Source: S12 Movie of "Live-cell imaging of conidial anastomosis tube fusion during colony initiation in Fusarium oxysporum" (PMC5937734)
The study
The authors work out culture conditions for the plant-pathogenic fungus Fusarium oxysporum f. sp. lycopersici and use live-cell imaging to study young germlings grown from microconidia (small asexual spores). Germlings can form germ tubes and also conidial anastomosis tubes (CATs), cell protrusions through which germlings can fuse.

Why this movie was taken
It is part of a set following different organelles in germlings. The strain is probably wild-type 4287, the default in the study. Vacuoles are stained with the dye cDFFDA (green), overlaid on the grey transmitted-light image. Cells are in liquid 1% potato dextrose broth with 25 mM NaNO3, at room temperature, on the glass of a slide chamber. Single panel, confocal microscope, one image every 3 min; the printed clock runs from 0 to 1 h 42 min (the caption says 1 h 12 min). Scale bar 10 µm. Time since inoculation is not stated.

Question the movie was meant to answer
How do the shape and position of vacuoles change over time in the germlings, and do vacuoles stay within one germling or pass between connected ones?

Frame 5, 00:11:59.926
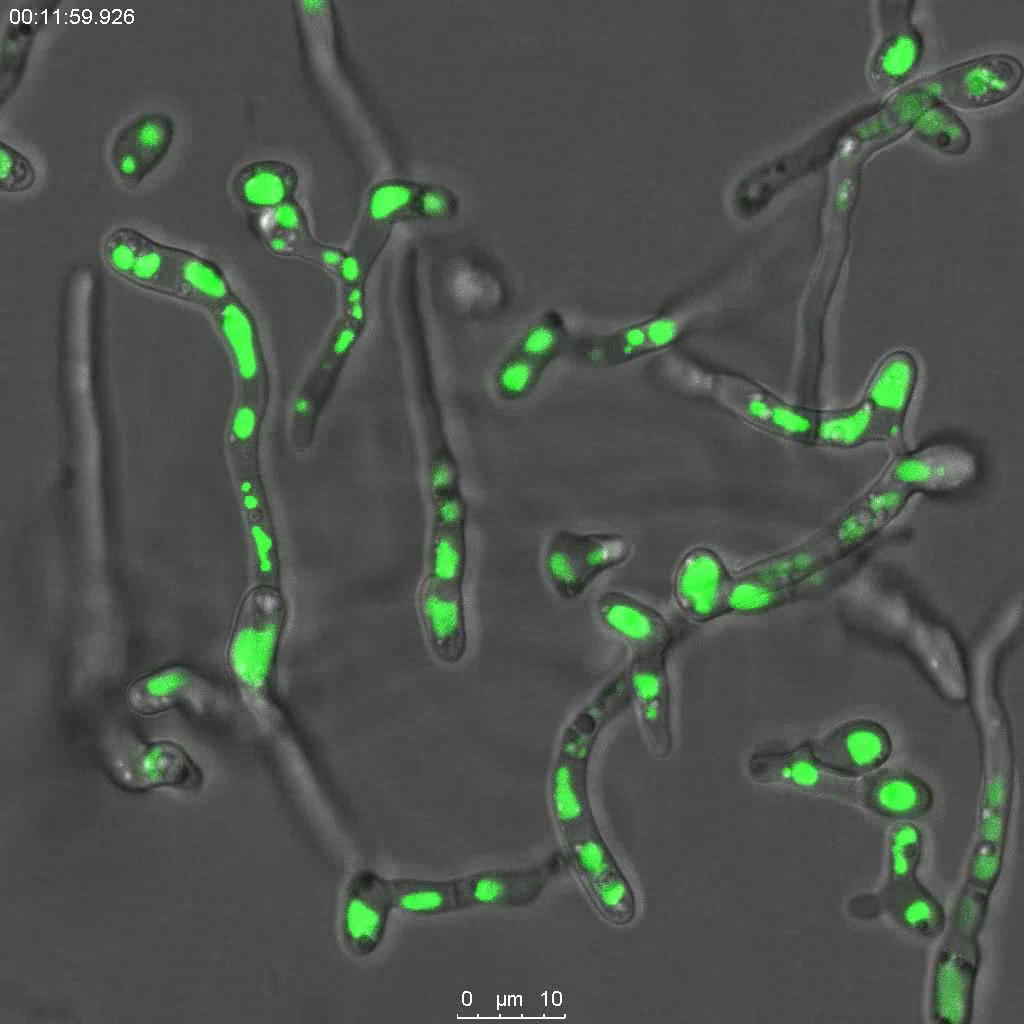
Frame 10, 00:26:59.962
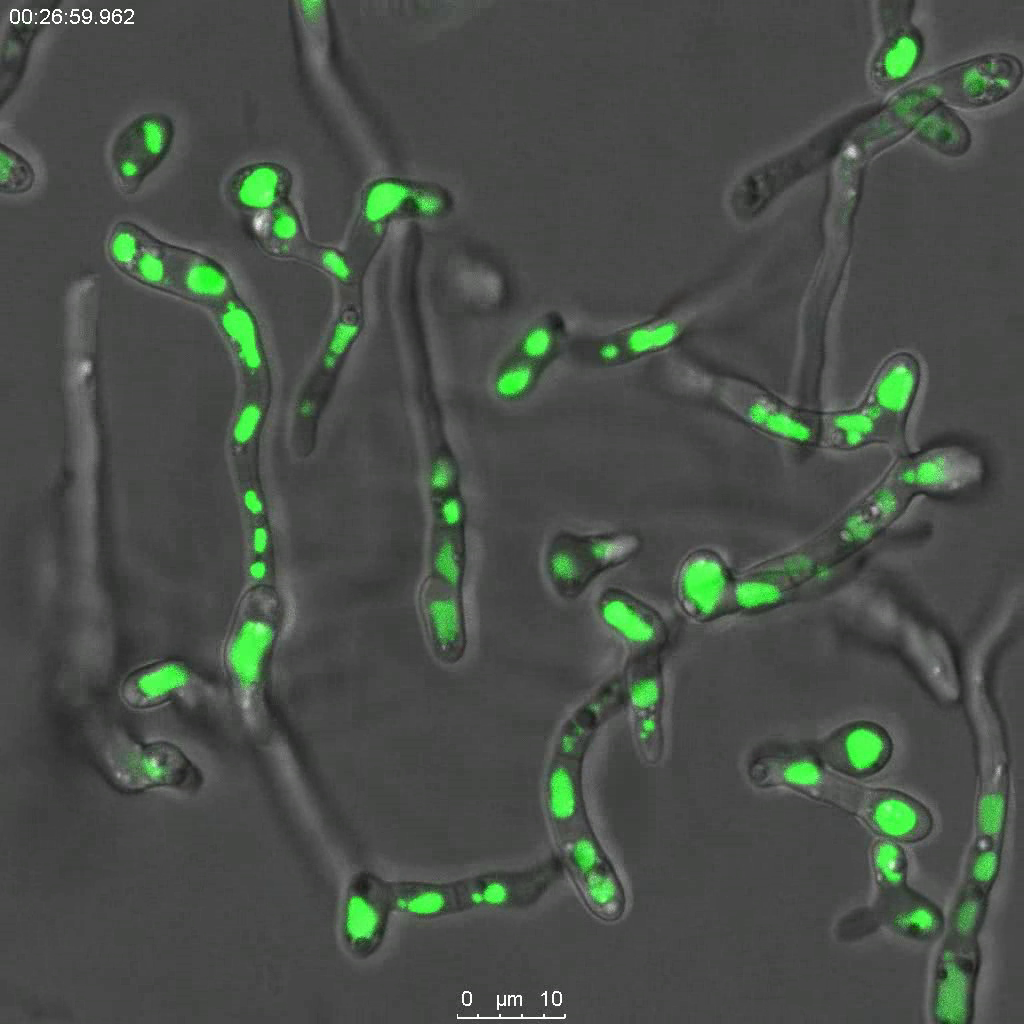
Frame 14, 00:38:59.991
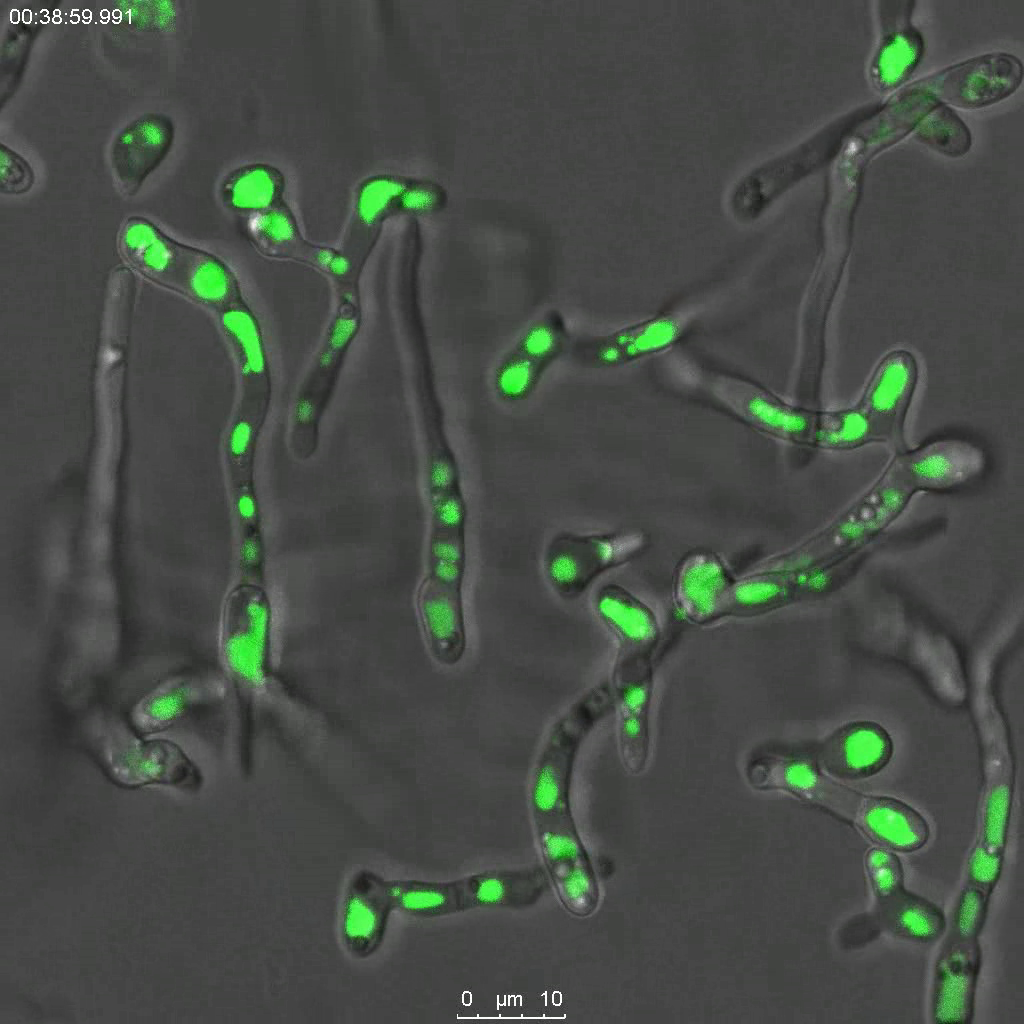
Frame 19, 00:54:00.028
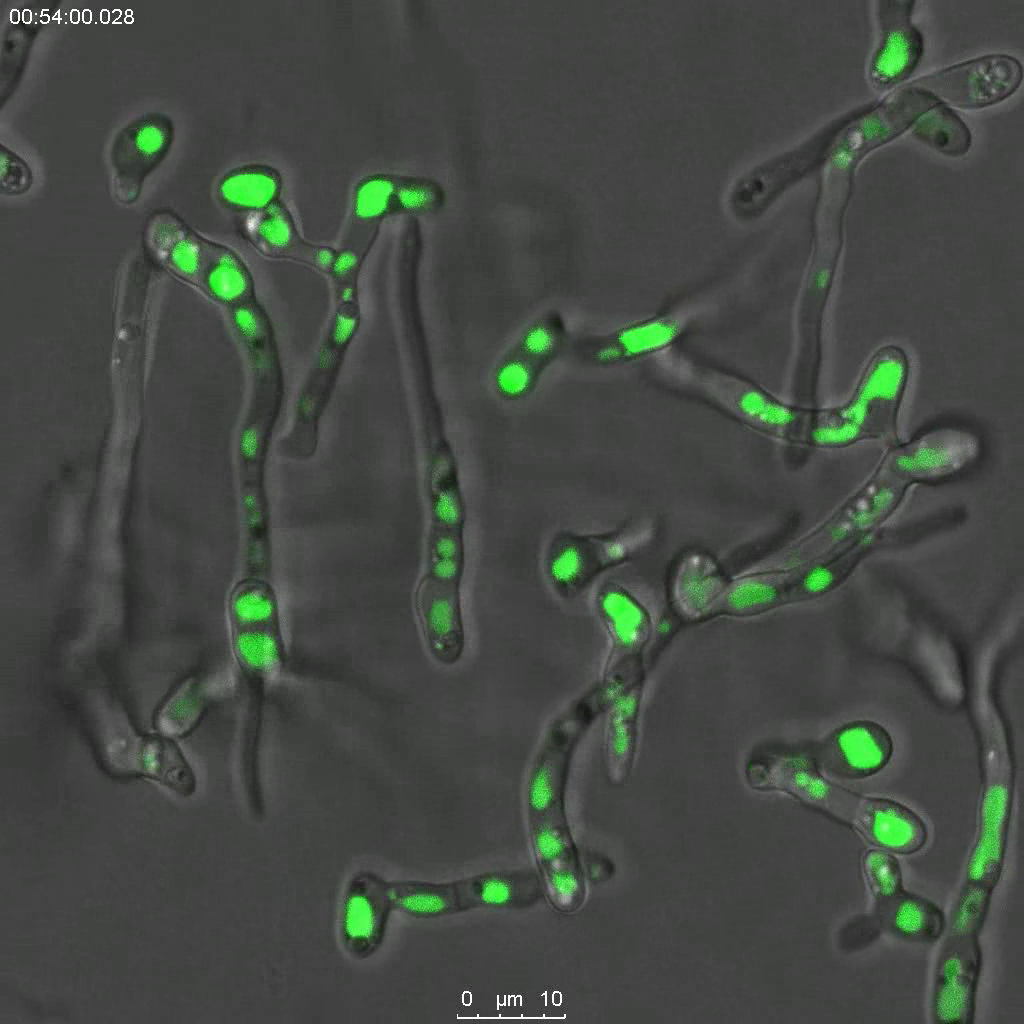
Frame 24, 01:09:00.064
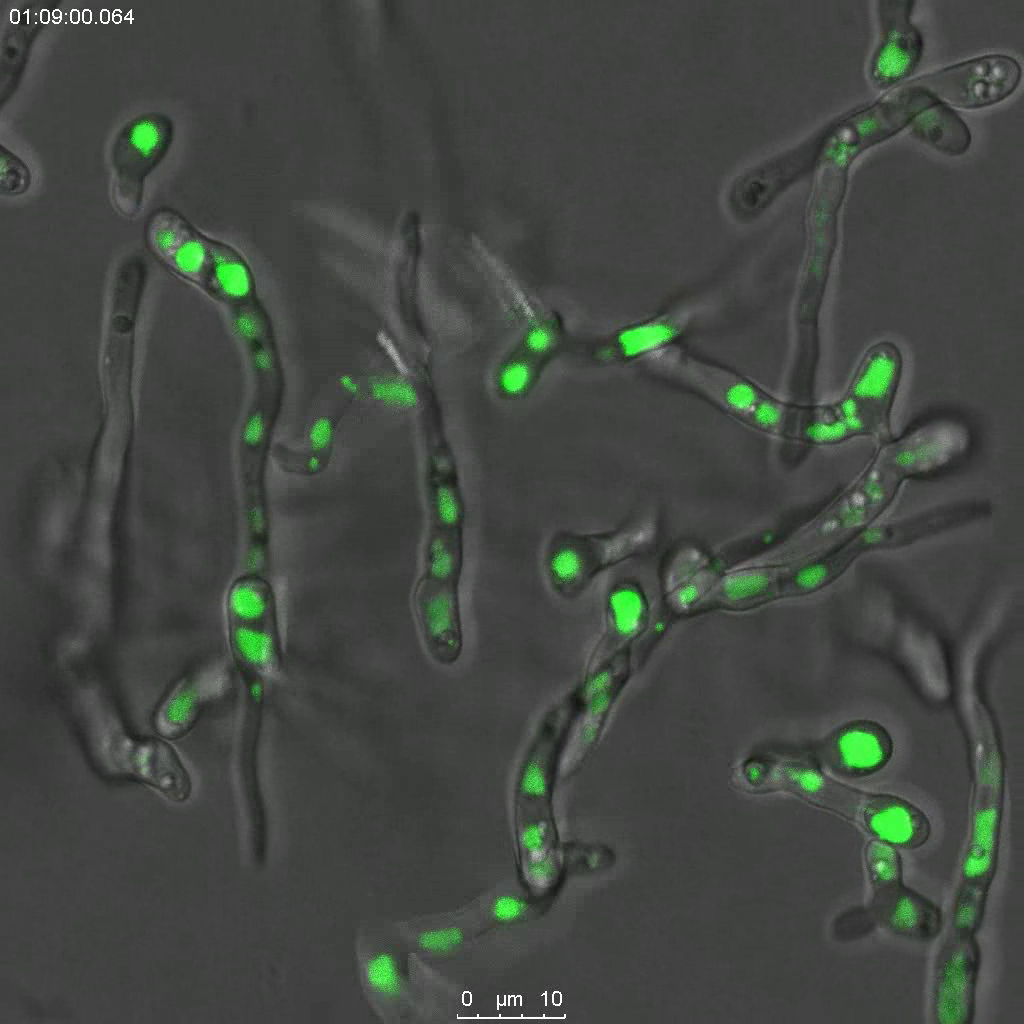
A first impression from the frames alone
Vacuoles span a probable older bridge between two spores. Frames: vacuoles move up to, lie across and leave the junction. A rod occupies it around frames 8-9, a vacuole reaches from the left arm into it at frame 12, and around frames 22-23 a thin labelled strand seems to run from it toward the right-hand spore. Inference: if this fork formed by CAT fusion, it is a better test of vacuole passage between germlings than the new contact, because labelled vacuoles sit in the shared region. The joining of the arms was not filmed, and a single vacuole is never followed from one spore into the other.

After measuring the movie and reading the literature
Vacuoles fill a fungal fork above a cross-wall
In one Y-shaped pair of probably fused fungal spores, stained vacuoles lie across the left arm's mouth and once send a thin thread into the right arm, but no clear crossing is seen at a likely cross-wall just below the fork.

The tests that would settle this, a wall stain, fast z-stacks and two vacuole colours, cannot be run on this movie. All that follows rests on one fork in one movie, frames 1-23.

The finding concerns a Y-shaped germling in which arms from two spore bodies join and continue as one tube. The first reader proposed an older fusion bridge spanned by vacuoles, and a better test of vacuole exchange than the new contact filmed later.

Part of this holds. Vacuole label sits in the fork in 23 of 23 frames. In 5 of 23 frames (8-12) it lies across the left arm's mouth without a dip; in frames 5 and 19 there are two bodies on either side of the inner corner. In 1 of 23 frames (22) a thin thread runs up the right arm, but contact with the right spore's vacuole is not shown.

One part does not hold. Just below the fork a thin dark line crosses the tube, in the same place in 20 of 23 frames. Vacuoles approach it from both sides. In 21 of 23 frames the green there is below that of the faint strand; frames 6 and 7 are ambiguous. The simplest reading is a septum, so the vacuoles below the fork are probably a separate set. It closes neither arm, so it does not refute exchange between the spores; it removes the lower tube from the test.

Several measurements go against this reading. The line is weak in most of frames 12-18. A dip nearly as deep lies at the left arm's mouth, where a wall could hide under saturated green. Segmentation splits the fork label in frames 9 and 12. My known-septum control failed. Sampling every 3 min could miss brief crossings.

That the fork arose by fusion is inferred; the paper says tip-to-tip fusion leaves one germ tube growing from the fused region. That this is the better test is not supported: Fig 18 uses another pair in this same movie with clearer passage, and I find a thread across that CAT in about frame 7. One dye in all cells cannot show mixing at either site. None of 5 other movies opened carries a vacuole dye.

Vacuole movement through CATs is thus already reported from this movie, and septa that restrict flow between fused germlings are known in Verticillium dahliae, where 68% of bridges carried one. What remains is one modest case: a fork, probably shared by two spores, with a likely septum below it.

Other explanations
1) A wall or tight neck at the left arm's mouth, with vacuoles only touching either side. For: the lobes repeatedly part at the same inner corner and often differ in brightness; a dark dip of -7.6 lies there; frames 9 and 12 segment as two objects. Against: no dip in green at the corner in frames 8-12, and no wall line by eye, though saturated green hides transmitted light there. 30%.
2) The strand in frame 22 is motion smear or a compression artefact. For: 1 of 23 frames, faint, fades near a compression-block edge, and the left spore lifts in frame 23. Against: thin, inside the arm, starts at the vacuole tip. 25%.
3) One branched germling rather than a fusion. For: joining not filmed, the left body is double. Against: a spore body at each end. 15%.
4) The dark line is optical or a compression artefact. For: block-like and weak in several frames. Against: same place in 20 of 23 frames and spans the tube. 20%.
5) Vacuoles cross the line between frames or as a faint thread (frames 6, 7). Not excluded.

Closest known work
Nearest on vacuoles: PMC5937734 (opened): same species and movie; vacuoles pass through CATs (Fig 18), fused tips grow on as one tube (Fig 8H). It does not describe this fork or a septum below it.
Nearest on septa: PMC8139932, Verticillium dahliae (opened at passages): 68.0% of 150 anastomosis bridges had a septum; organelles appear to move through CATs; flow was temporarily restricted at septa; nuclei were never seen crossing septa in CATs. It differs in species, in having no dedicated vacuole dye in the passages read, and in septa within the bridge or young hypha.
PMC3271119, Colletotrichum (keyword search): nothing relevant found. PMC8780837, F. oxysporum calcium (keyword search): no vacuole passage found. PMC2695808 (abstract only): septa can close in Schizophyllum.
Left as new: one example of vacuoles in a fusion fork above a likely septum.

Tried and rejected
A known-septum control in the Fig 18 pair failed: green appears across my gate (maximum 101 or more), so the gate probably missed the septum, or the septum is passable; the method's ability to identify a septum is therefore not validated. The control for seeing a crossing worked: in the Fig 18 CAT gate the lowest row maximum is 26 in frame 7 and 12 or less in the other 22 frames. Vacuoles leaving the fork down the tube: no clear case. A strand in frame 23: rejected, arm minimum 1.3. Frames 24-35: fork turned and out of focus.

